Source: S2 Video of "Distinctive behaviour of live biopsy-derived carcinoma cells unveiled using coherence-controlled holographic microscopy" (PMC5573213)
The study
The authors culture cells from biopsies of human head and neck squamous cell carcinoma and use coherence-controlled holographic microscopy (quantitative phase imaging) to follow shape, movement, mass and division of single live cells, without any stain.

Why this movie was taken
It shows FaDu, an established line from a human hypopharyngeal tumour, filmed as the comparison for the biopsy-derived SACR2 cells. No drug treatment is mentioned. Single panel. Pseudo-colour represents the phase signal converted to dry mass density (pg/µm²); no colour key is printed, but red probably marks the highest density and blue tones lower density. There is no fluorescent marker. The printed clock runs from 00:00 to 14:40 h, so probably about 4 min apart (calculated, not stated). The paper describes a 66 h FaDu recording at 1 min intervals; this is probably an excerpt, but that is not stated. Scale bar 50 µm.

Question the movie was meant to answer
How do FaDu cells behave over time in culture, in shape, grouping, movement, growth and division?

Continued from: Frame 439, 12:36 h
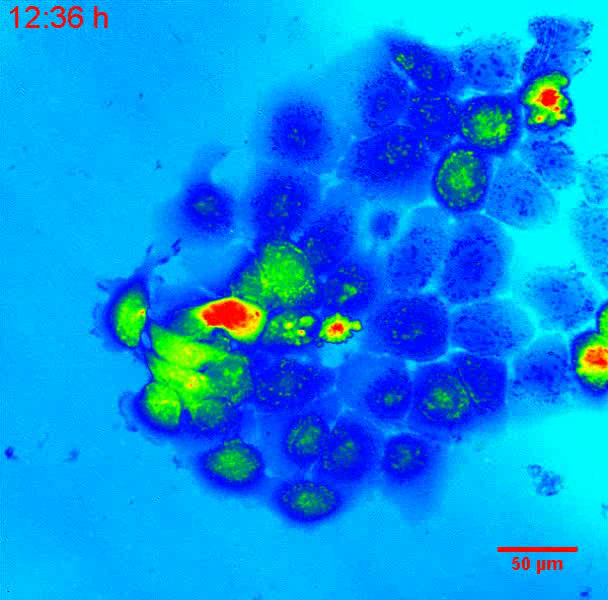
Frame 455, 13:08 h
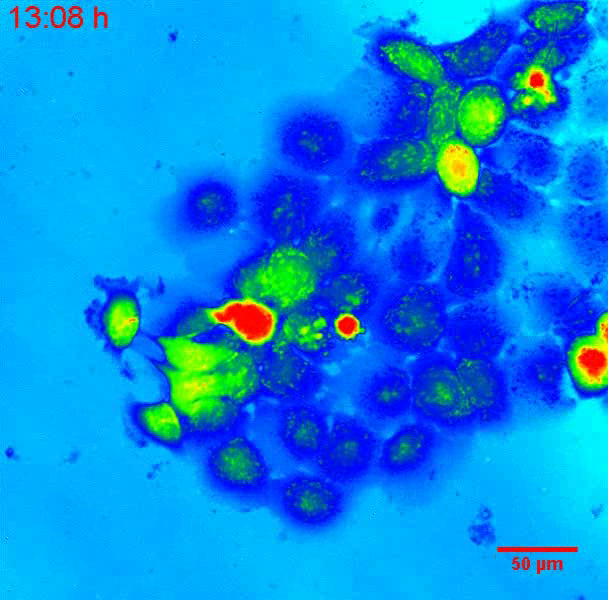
A group of upper-right cells now pulls together around the two rounding cells. The lower one shrinks to a smooth, dense oval by 13:08 h and its partner condenses more slowly; neither shows a plate or divides. The outer neighbour thickens by 12:42 h, the cell between them by about 12:58 h, and the upper-left edge cell becomes a dense wedge. A flat cell below tapers toward the oval from 12:52 h. This fits tension spreading through cell contacts, with mitotic rounding still possible in the two central cells. A rising baseline on this side adds to the apparent gains, but not to the shape changes.

The dying interior cell loses its blebs and compacts into a small dense sphere by 12:58 h, consistent with apoptotic condensation. The arrested-looking cell's core shrinks further amid ragged lobes.

At the left margin, the clump draws inward about 10 µm while two outer cells stay behind, leaving gaps crossed by thin tethers. The saturated cell above it shifts inward and rounds, and a notch by 13:08 h sets off its tail, which may be a separate cell lying against it. It remains undivided, so mitotic entry and contraction both fit.

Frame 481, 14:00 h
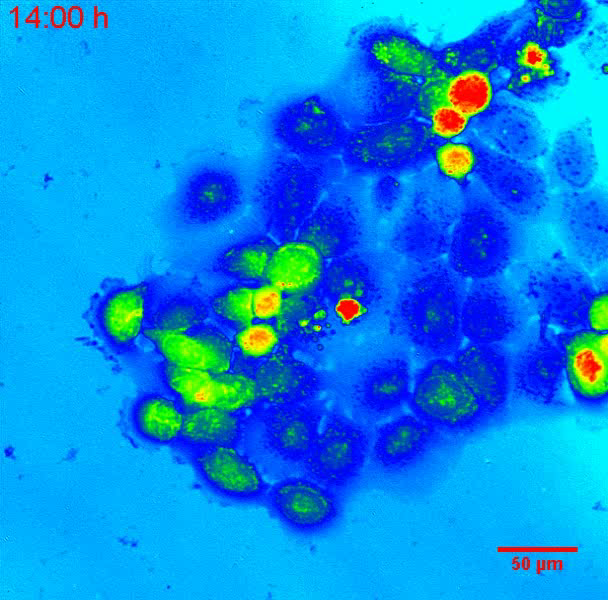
Mitosis explains two of the cells left uncertain. In the upper-right pair, the lower oval cell gathers a dense central bar, its probable metaphase plate, by 13:26 h and keeps it through 13:38 h. By 13:52 h it has become two daughters, one pressed against the still-round partner and the other thinning by 14:00 h. That partner climbs to saturation as a smooth sphere by 13:34 h, now favouring mitotic entry over contraction, though saturation hides any plate.

The saturated left-margin cell also divides: two dense bands part at 13:44 h, and by 13:50 h there are two daughters, each carrying one. Its tail is a separate cell, which flattens beside them.

Below, the clump resolves into separate granular cells, and lamellae refill much of the gap to the outer cells, consistent with re-adhesion. A large mid-island cell draws into a smooth dome, perhaps early mitosis or contraction. The apoptotic-looking cell stays small, dense and ragged-edged, without respreading.

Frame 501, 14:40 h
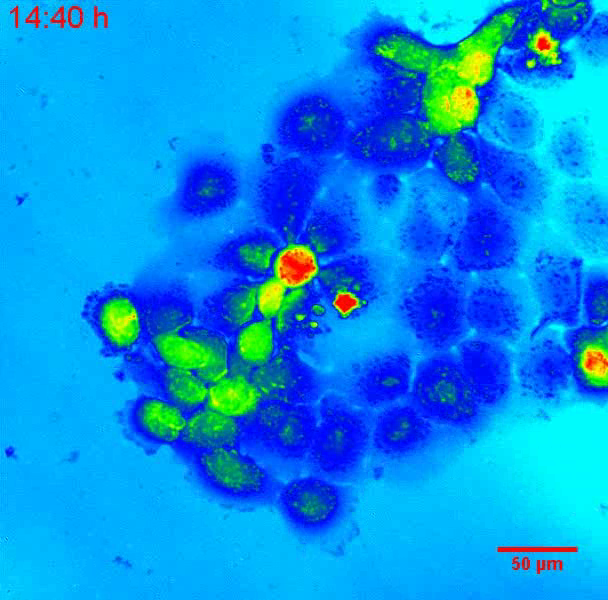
The last uncertain cell of the upper-right pair was mitotic: it is stretched with a waist by 14:06 h and two dense daughters by 14:14 h, roughly 35 min after it became fully round. Both daughters lose density by 14:40 h, consistent with early respreading. The previous division's lower daughter flattens by 14:34 h, well ahead of its sister. A thick band then appears along the free edge beside them and the margin curves inward, so an edge cell may be contracting, or a daughter spreading along the edge.

The mid-island dome condenses abruptly between 14:06 and 14:14 h into a sphere with strands to its neighbours. A dense bar crosses it from about 14:20 h, most likely its metaphase plate, so it is in mitosis and still undivided when the film ends. Below it, the recent sisters elongate and thin as they regain adhesion, and the clump's cells show clearer borders.

The apoptotic-looking cell stays compact, and the arrested-looking cell keeps its small ragged core, so neither recovers on film.

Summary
FaDu cells form a cohesive epithelial island in which they cycle asynchronously while contacts pull their neighbours about. I count 17 clear divisions, from 00:18 to 14:14 h, plus one probable one in the saturated lower chain at 08:36 h. A cell entering mitosis rounds within minutes, piling existing mass onto a smaller footprint, and usually stays round for about 35–60 min before splitting quickly. Metaphase plates or separating chromosome bands were visible in several, and a last cell was at its plate when the film ended. Daughters then regain adhesion and flatten, taking from under half an hour to over two hours; one lower-margin daughter was still thick at 14:40 h, over nine hours after dividing.

Other edge cells thicken and relax without dividing (02:20–03:06 h), which fits actomyosin contraction. As cells divided and contracted, the left and lower margins drew inward (06:32–09:00 h), then spread outward again as dense cells flattened (10:14–12:00 h). Divisions occurred both at the margin and inside the sheet, including the first. One small interior cell, dense and unspread at the start, took over four hours to flatten, then blebbed and condensed from 12:22 h, probably by apoptosis. A cell round from the start broke down after 10:08 h.

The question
The movie answers the question partly. Division and shape are clear: 05:36 and 09:00 h show rounded cells and dense daughters among flat cells, and 12:00 h shows many flattened again. Grouping is also clear, since the island persists from 00:00 to 14:40 h despite gaps and rearrangement. Movement is mostly local shifts of 10–30 µm within the island, with no sustained escape of single cells, but cells leaving the field cannot be followed. Growth is not answered: cell number rises, but density saturates, the baseline drifts and no per-cell total mass is given. SACR2 cells are not shown here; the paper's separate SACR2 movie shows many single cells on open substrate and describes cells leaving their sheet, so cohesion is the plainest contrast, but rates cannot be compared by eye.

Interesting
First, the plate-bearing interior cell sent two chromosome bands to two main lobes at 08:24 h while a small third lobe pinched off, rejoined its sisters through bridges, and separated by 10:14 h as an unusually small flat cell that persists to 14:40 h. Confidence is moderate that this cell came from the lobe, because the three were merged for a time, and low that a multipolar spindle caused it, because only two bands showed. Tri- to hexapolar figures made up 4–8% of mitotic figures in the most bridge-prone of other head and neck tumour lines [PMC2376110]. Labelled histone and centrosomes would test it.

Second, the upper-right cell stayed round and undivided for 10 h, then became lobed with a shrinking core. This could be mitotic arrest ending in death, or a loosely attached dying cell. I am fairly sure it never divided normally, but unsure why. Histone, cyclin B and caspase reporters would separate these.

Third, nearby cells divided close together: three around 04:28–05:10 h, three around 08:28–08:44 h, and an adjacent pair around 13:52–14:14 h. Shared ancestry, tension or chance could explain this. Confidence is moderate in the clustering and low in the cause. Spatial statistics on the 66 h recording, lineage tracing and E-cadherin or myosin inhibition would test it.

